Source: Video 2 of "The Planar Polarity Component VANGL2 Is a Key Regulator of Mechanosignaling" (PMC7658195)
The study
The authors use Looptail mice, which carry a dominant-negative Vangl2 missense mutation (S464N), and compare them with wildtype littermates. They use living lung slices and cultured lung epithelial cells to study cell movement, the cytoskeleton and cell mechanics.

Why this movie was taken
It is the mutant half of a pair; Video 1 is the wildtype. A 300 µm thick slice from a postnatal day 3 Vangl2 Lp/+ (heterozygous) lung, at an age when alveoli are forming, is kept alive ex vivo. EpCAM-FITC antibody labels epithelial cells; the orange display is a false colour. Single panel: a deconvolved widefield z-stack (ten planes, 1 µm apart) shown as a tilted 3D box, about 338 µm wide and 10 µm deep, with axis scales in µm. Images were taken every 15 min for 13 h; the clock is printed at top right (h:min:s). Many of the file's 120 frames are repeats; about 53 are distinct.

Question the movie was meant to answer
How do epithelial cells behave in the Vangl2 Lp/+ lung slice over this period, and how far, if at all, do individual cells move?

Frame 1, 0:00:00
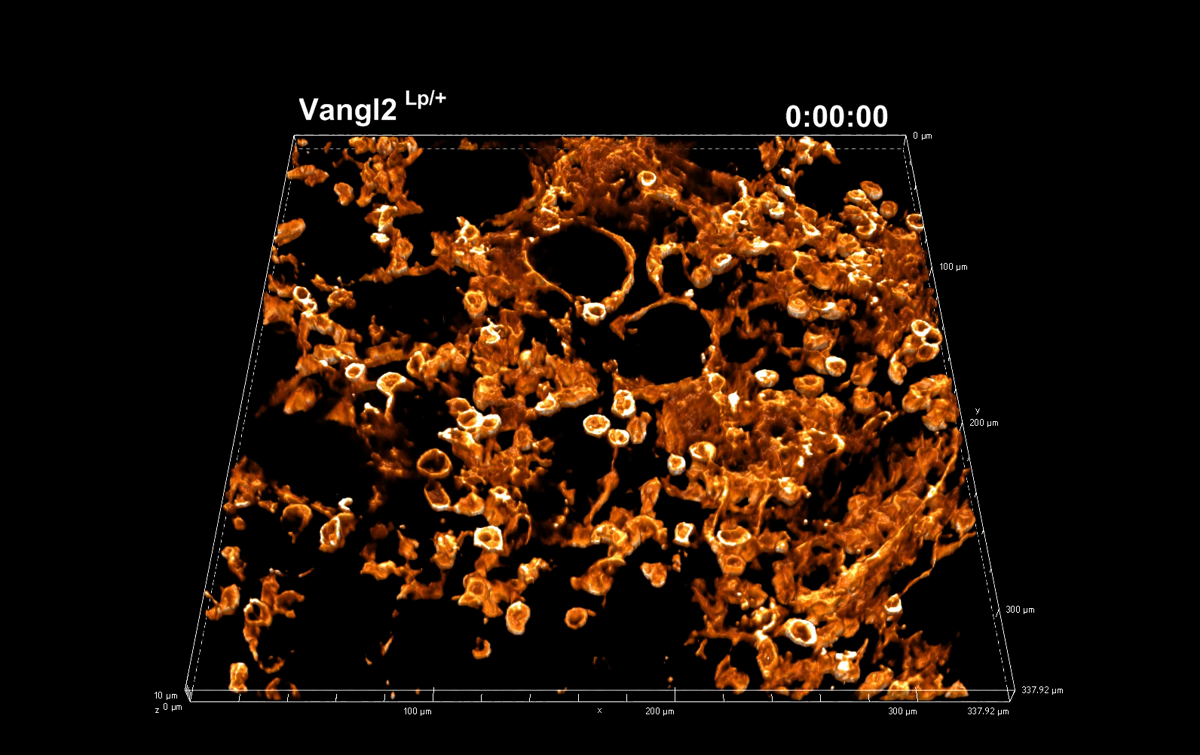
This living slice samples the gas-exchange region of a mouse lung at postnatal day 3, as broad saccules begin to be subdivided into alveoli. In the normal lung, flat type I cells cover most of the airspace surface, while cuboidal type II cells make surfactant and renew the epithelium. Beneath them, myofibroblasts, elastin and capillaries help raise new septa, and epithelial cells must move and change shape as the walls remodel. VANGL2 is a membrane planar polarity protein that helps orient cells and their actomyosin. Looptail protein traffics poorly and interferes with its normal partners, so this heterozygote should retain only partial function. The experiment asks how far such epithelial cells move over 13 h.

At the start, EpCAM outlines many rounded cells about 10–15 µm across, singly or in small clusters along the walls; their size and shape suggest type II cells, though no subtype marker confirms this. Continuous thin epithelium probably lines the two rounded spaces, the larger about 50 µm wide, while the broad sheets are probably walls seen face-on. Stroma and vessels are unlabelled, so dark areas need not all be air. Some cells bear slender strands, but whether these are protrusions or stretched wall edges, and whether any cell is motile, requires later frames.

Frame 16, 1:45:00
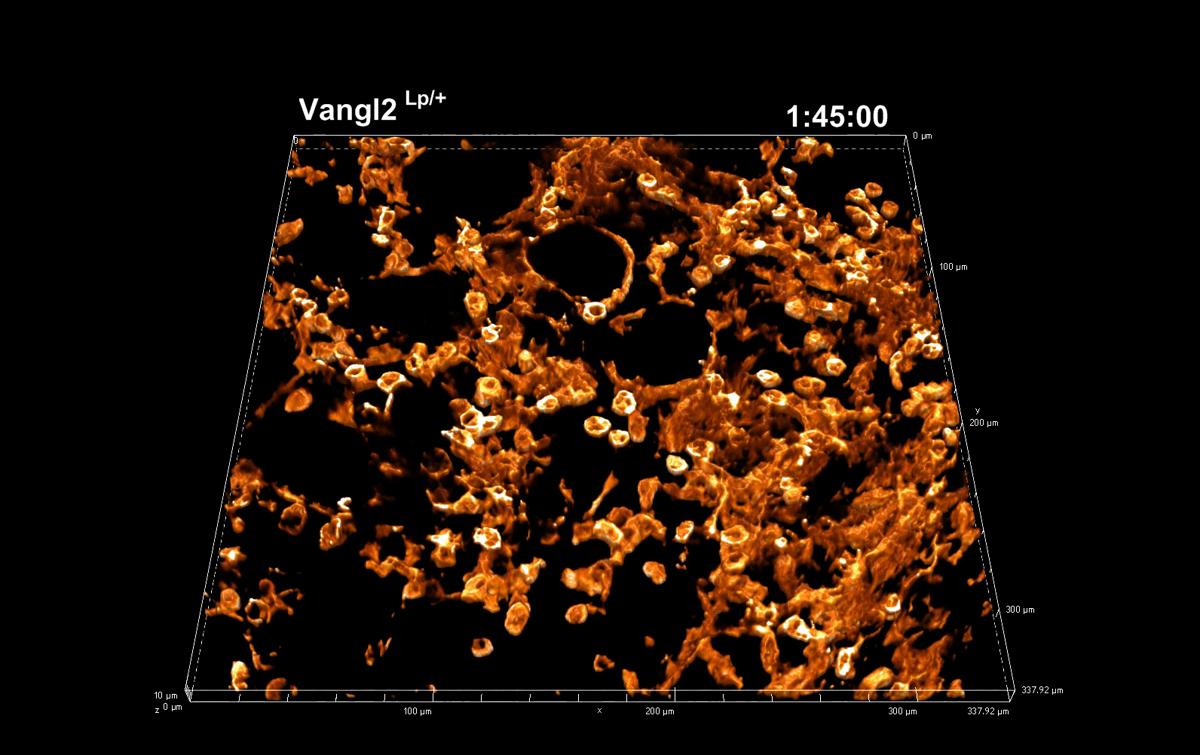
The epithelium's sheets change while most individual rounded cells hold their places. The three rounded cells beside the central sheet, the cell set into the larger airspace's rim and the scattered cells near the front keep nearly the same positions for 1 h 45 min, moving far less than a cell diameter. They are probably held by neighbours and matrix. Whether reduced VANGL2 function adds to this stability cannot be judged from the mutant alone.

The broad front-right sheet changes most, especially after 1:15: its surface rearranges, the gap behind it narrows and the bright crest running along it is lost as a distinct line. The thin strand beyond its outer edge remains, and patches of epithelium begin to appear in the dark space past it. A large rounded cell at its border goes from an open ring to a flattened profile. These changes in place suggest a wall sliding, sagging or shifting in depth rather than cells crawling.

The smaller airspace's upper rim opens a gap by about 1:00 that widens by 1:45, and one large ring-shaped cell fades while neighbours stay bright; both probably left the 10 µm imaged depth, though wall retraction or cell loss remains possible.

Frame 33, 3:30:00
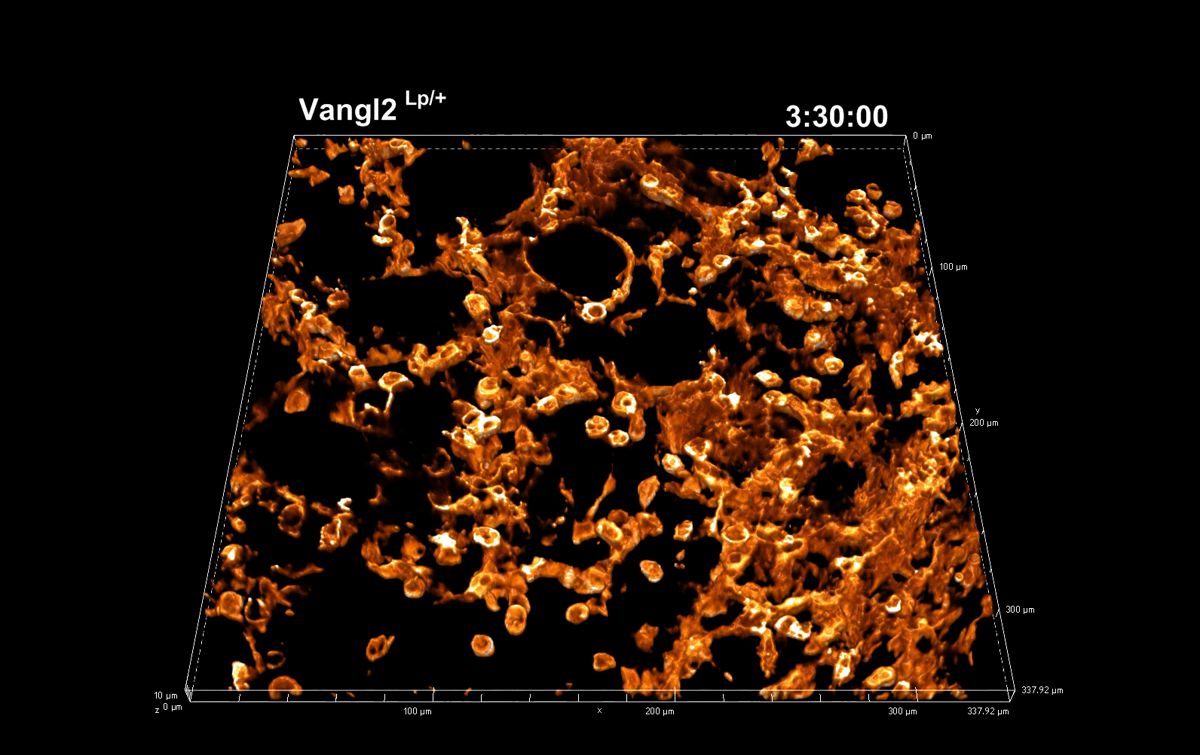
The epithelium comes into view across more of the front of the slice, while its rounded cells stay anchored. The trio beside the central sheet, the cell in the larger airspace's rim and most scattered cells near the front again move less than a cell diameter, so after 3.5 h none of these shows sustained migration.

The front-right wall broadens: epithelium fills about half of the dark space that had lain along its outer edge, and many holes in front of it close. From about 2:30 small ring-shaped profiles, only about 5 µm wide, gather at its back end, clearest by 3:15. They are narrower than the rounded cells elsewhere, so they are probably the tips of cells entering the imaged depth as the wall tilts or slides, rather than cells that crawled there. The gap behind the wall becomes more rounded and enclosed.

At the front centre, two separate pieces of epithelium join into one band across a gap of about 10 µm by 2:45. Spreading could do this, but an hour is quick for it: a cell extending along an alveolar wall in other P3–P4 lung slices advanced about 1.3 µm per hour (PMC6414680).

An isolated cell near the front left fills out in place, while rounded cells along the left wall lose their distinct outlines in sheet-like epithelium. Neither need mean cell birth or death.

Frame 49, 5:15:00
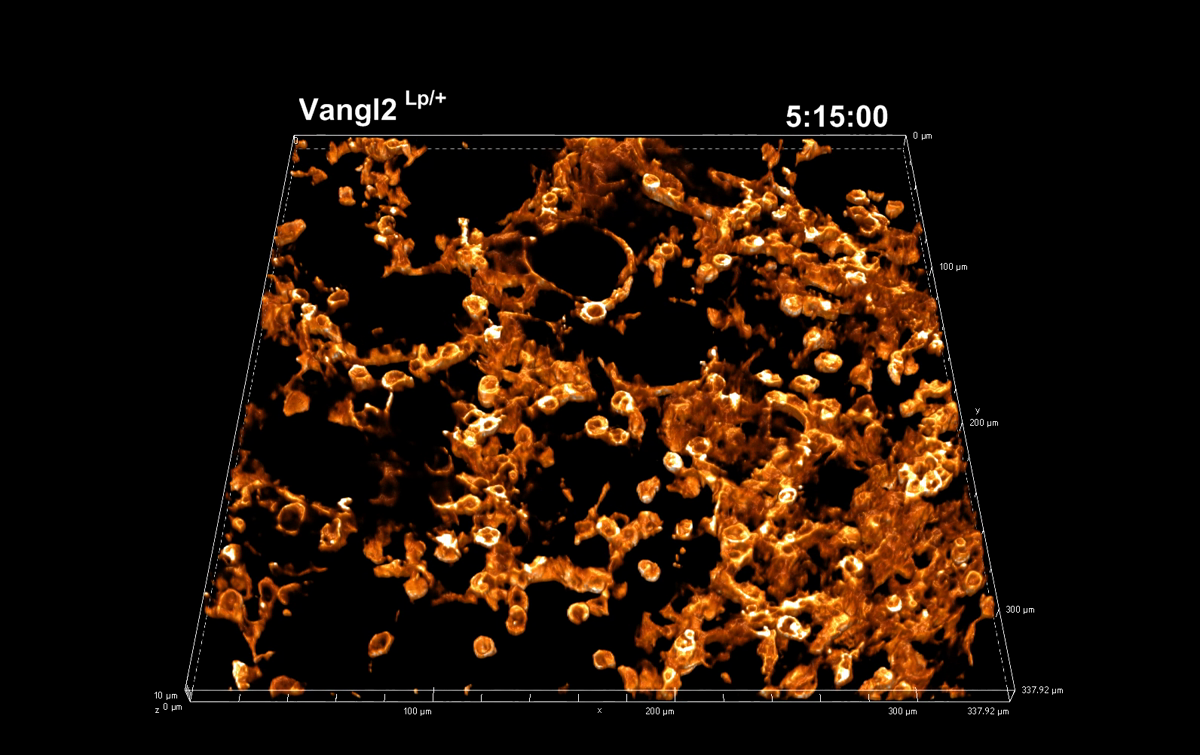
The wall epithelium keeps shifting while its rounded cells stay anchored: the trio beside the central sheet, the cell in the larger airspace's rim and most scattered front cells still move less than a cell diameter, now over 5 h 15 min.

At the back end of the front-right wall, the earlier small ring-shaped profiles widen and sharpen, most clearly from 4:45, into a compact cluster of bright, closely packed cells. Other rounded cells become distinct within this wall and along its outer edge, with no visible path of arrival. Epithelial cells in wildtype P3 slices do migrate together into clusters (PMC6414680), but here the group emerges in place, so a wall tilting or sliding through the shallow imaged depth fits better. Proliferation could also enlarge a cluster, but no division is resolved. The sheet in front of the cluster stays nearly continuous.

Elsewhere the epithelium opens. The smaller airspace's upper rim thins to fragments, and small holes in the central sheet enlarge toward one oval opening. This could be the hollowing that forms new airspaces in other slices, or simply the sheet leaving the imaged depth. The band at the front centre persists.

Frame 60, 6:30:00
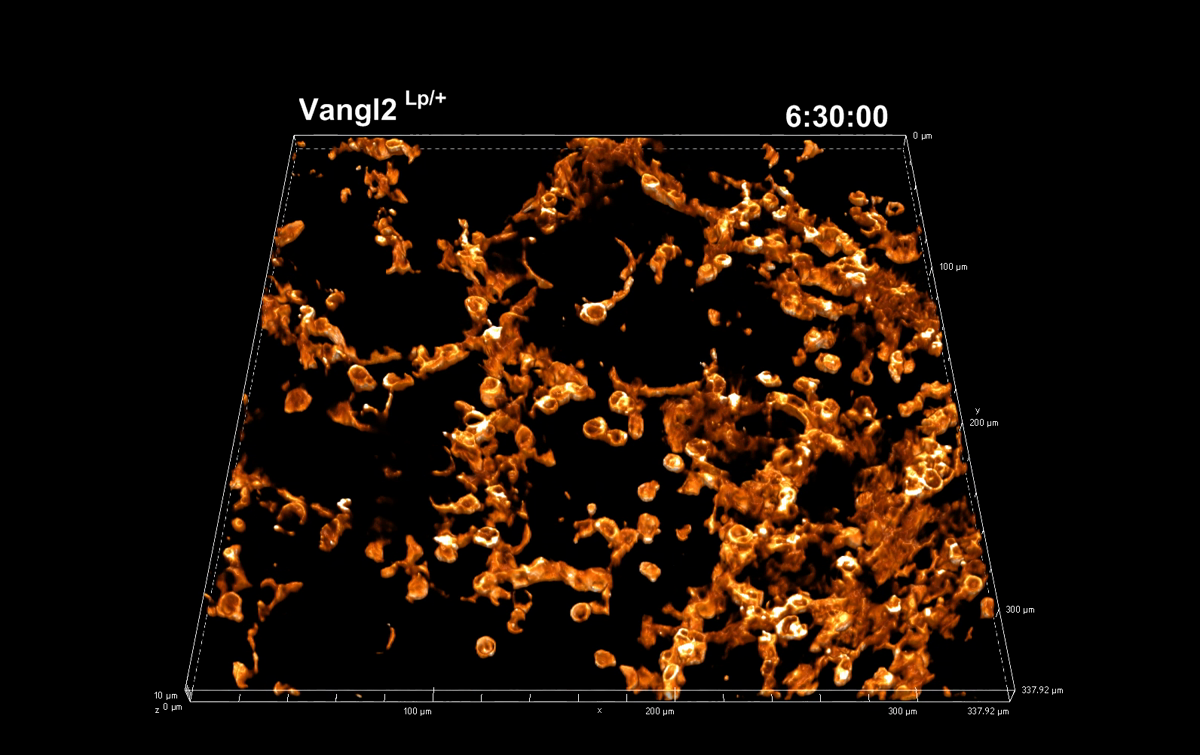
The epithelium loses its thin sheets from view across the whole slice while its rounded cells still stay in place. The loss begins after 5:45 and runs mostly between 6:00 and 6:30, when every quarter of the field loses labelled area together. The larger airspace's rim, nearly complete before, breaks open at its back and front-left, and the last of the smaller airspace's upper rim all but disappears. Yet the rounded cell in the larger rim remains put, as does the trio beside the central sheet; 6.5 h have now passed without sustained migration among these landmarks.

An isolated front-left cell goes from a ring to an open crescent and then a sliver, almost in place. A simultaneous loss everywhere probably reflects the slice or focus slipping relative to the 10 µm imaged depth, rather than airspaces rupturing one by one, although cell death, retraction or loss of EpCAM signal could contribute locally.

In the front-right wall, the gap beside the compact cluster widens, the sheet in front becomes perforated and the oval opening in the central sheet grows. The cluster's cells keep their arrangement, with outlines now about 10 µm wide and more open, as expected if the wall now cuts them nearer their middles.

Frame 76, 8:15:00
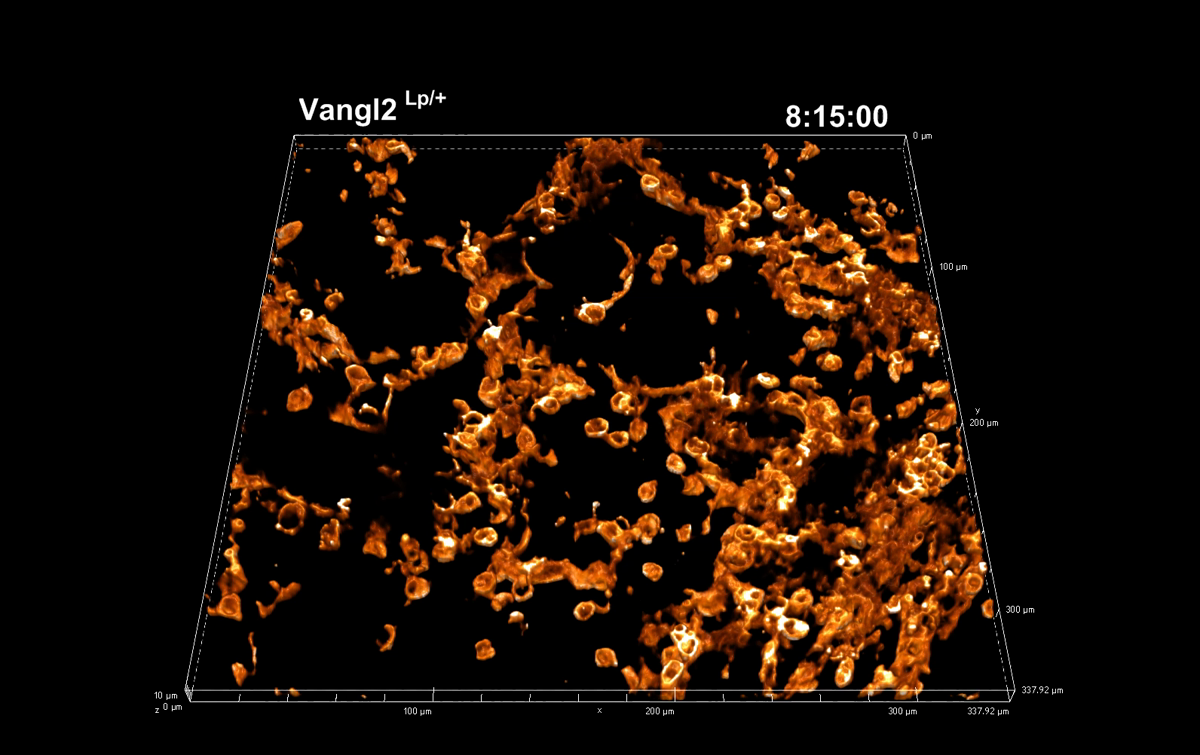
The epithelium keeps its rounded cells in place while its walls again change together. The trio beside the central sheet and the cell in the larger airspace's rim still move less than a cell diameter, so these landmarks show no sustained migration over 8 h 15 min.

The front-left cell that had thinned to a sliver regains a broader crescent at nearly the same spot. This argues against death as the cause of its earlier fading and favours tissue drifting through the shallow imaged depth. Nearby, one cell's arc becomes a nearly complete ring while another ring shrinks to a small solid profile, so the drift is probably uneven, as in a tilting or flexing slice.

In the front-right wall, the compact cluster gradually shows more and smaller cell outlines without spreading apart. Deeper neighbours are probably entering view; division remains possible but is not resolved. The sheet in front of it becomes more continuous by 8:15, while the adjacent gap stays open. The larger airspace's rim also remains incomplete.

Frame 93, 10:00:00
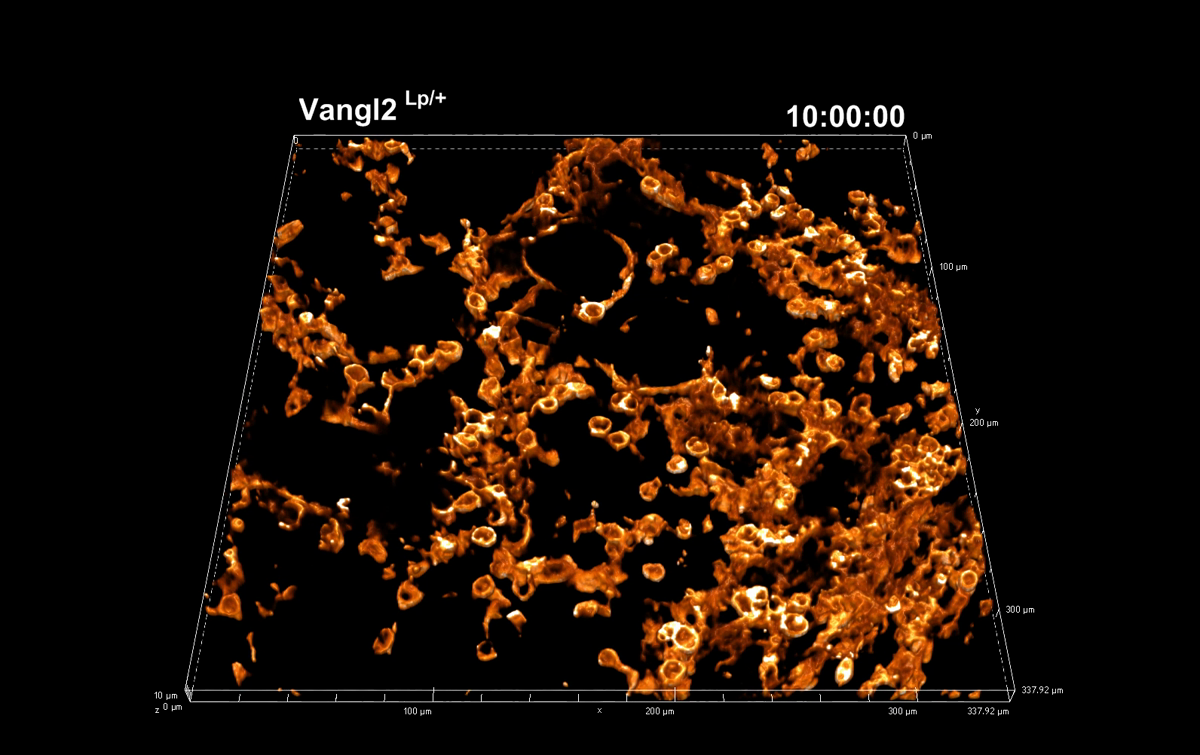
The epithelium brings thin walls back into view for a short time while its rounded cells hold position. The larger airspace's rim is still open at 9:15, forms an almost complete ring by 9:45 and is already thinning again at 10:00, with its rounded cell in the same place. Thin epithelium strengthens and weakens in every part of the field over the same half hour, and even traces of the smaller airspace's upper rim reappear. This argues against lasting rupture and favours the slice or focus moving in depth; separate walls re-spreading would not be expected to keep time with each other.

In the central sheet, meshed epithelium partly fills the oval opening, mostly after 9:15, while the separate gap beside the compact cluster stays open. That cluster keeps its arrangement. Near the front left, one crescent-shaped cell fills out while a neighbouring solid profile becomes an open cup, so depth also shifts unevenly.

The trio beside the central sheet keeps its place, but from about 8:45 its rearmost member shows a second, smaller ring against its side. This may be a neighbour entering the imaged depth; division is possible, but no rounding up or furrow is resolved. After 10 h, the landmark cells show no sustained migration, and mutant data alone cannot attribute this to VANGL2.

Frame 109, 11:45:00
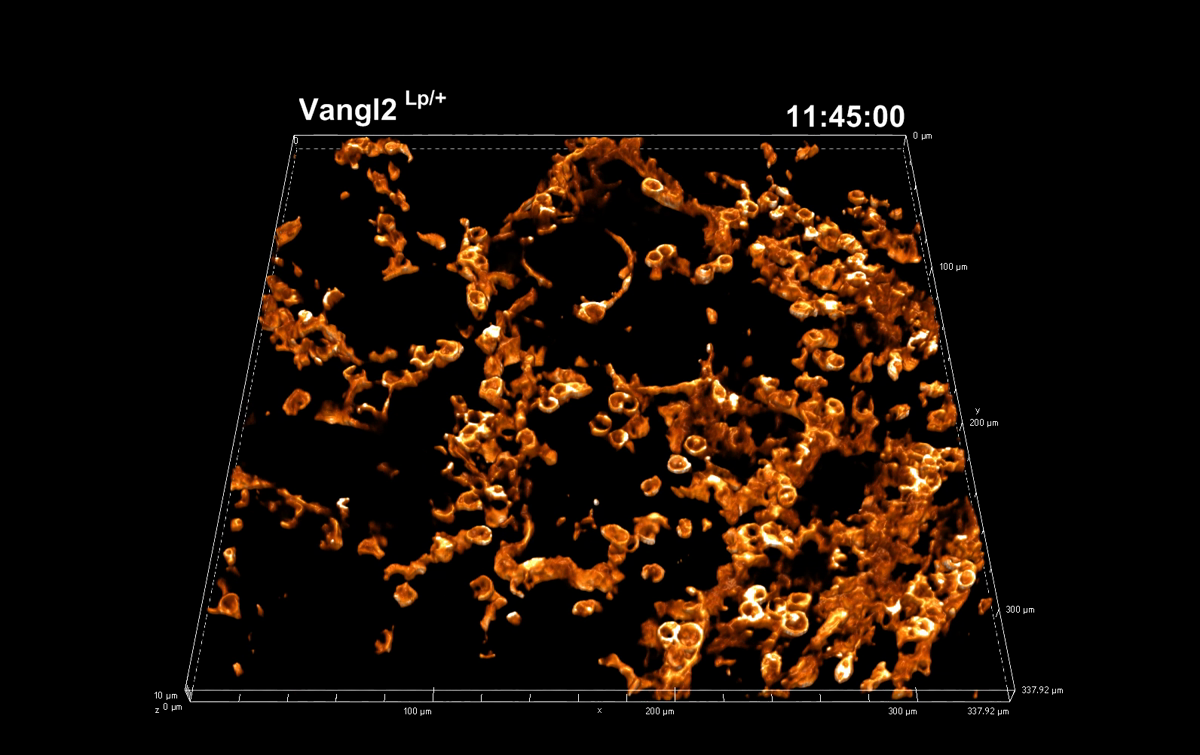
The walls thin out of view again while the rounded epithelial cells stay anchored. The loss is quick: the larger airspace's rim loses its back and left parts by 10:15–10:30 and then changes little to 11:45, yet its rounded cell stays put. Because this rim has now opened, closed and reopened within about an hour, in step with thin epithelium elsewhere, rupture and repair look unlikely; depth shift of the slice or focus explains it better.

The front-right wall follows the same timing. Its sheet becomes perforated and the gap beside the compact cluster enlarges by 10:30, then both stay roughly steady. The cluster loses many of its small packed outlines without any visible cell departing, so its membership probably depends on the depth sampled; this weakens division as the reason it had seemed to grow. Meanwhile rounded cells along the wall's outer front edge become distinct as a second packed group, again with no path of arrival. Local contraction could add to the openings, but no cell is seen pulling them.

The trio beside the central sheet keeps its arrangement. Its rearmost member and the ring beside it become two clear outlines side by side, more like two touching cells than one cell changing shape. After 11 h 45 min, these landmarks still show no sustained migration.

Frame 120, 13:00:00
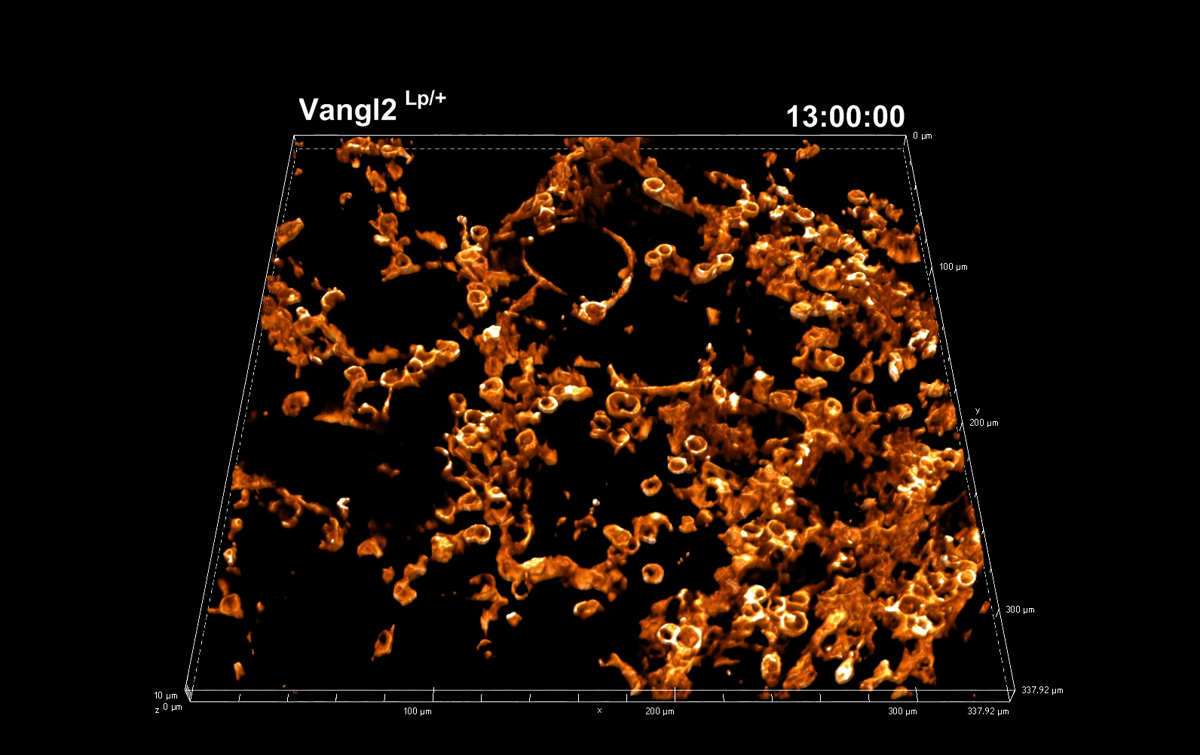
The rounded epithelial cells end the 13 h almost where they began, while thin walls return weakly around them. The trio beside the central sheet and the cell in the larger airspace's rim lie within about 2–3 µm of their starting places, far less than a cell diameter. That airspace's left and right rims lengthen, leaving a gap at the back, and the left airspace's front rim becomes more continuous.

The trio's rearmost member and the ring beside it now share one outer outline about 16 µm wide, with the partition between them fainter and incomplete. Division would be expected to sharpen a partition, so this sequence fits two pressed-together cells cut at a changing depth; fusion or swelling cannot be excluded.

In the front-right wall, sheet-like epithelium fills a little of the meshwork, the gap beside the compact cluster narrows slightly, and small packed outlines reappear in the cluster. The oval opening in the central sheet hardly changes. Such repeated, partly reversible change most likely reflects tissue or focus drifting through the shallow imaged depth; local spreading could contribute.

The landmark cells therefore show little net migration, but flat cells and depthwise movement cannot be tracked reliably. Reduced VANGL2 function may limit motility, but only comparison with the wildtype slice can test that.

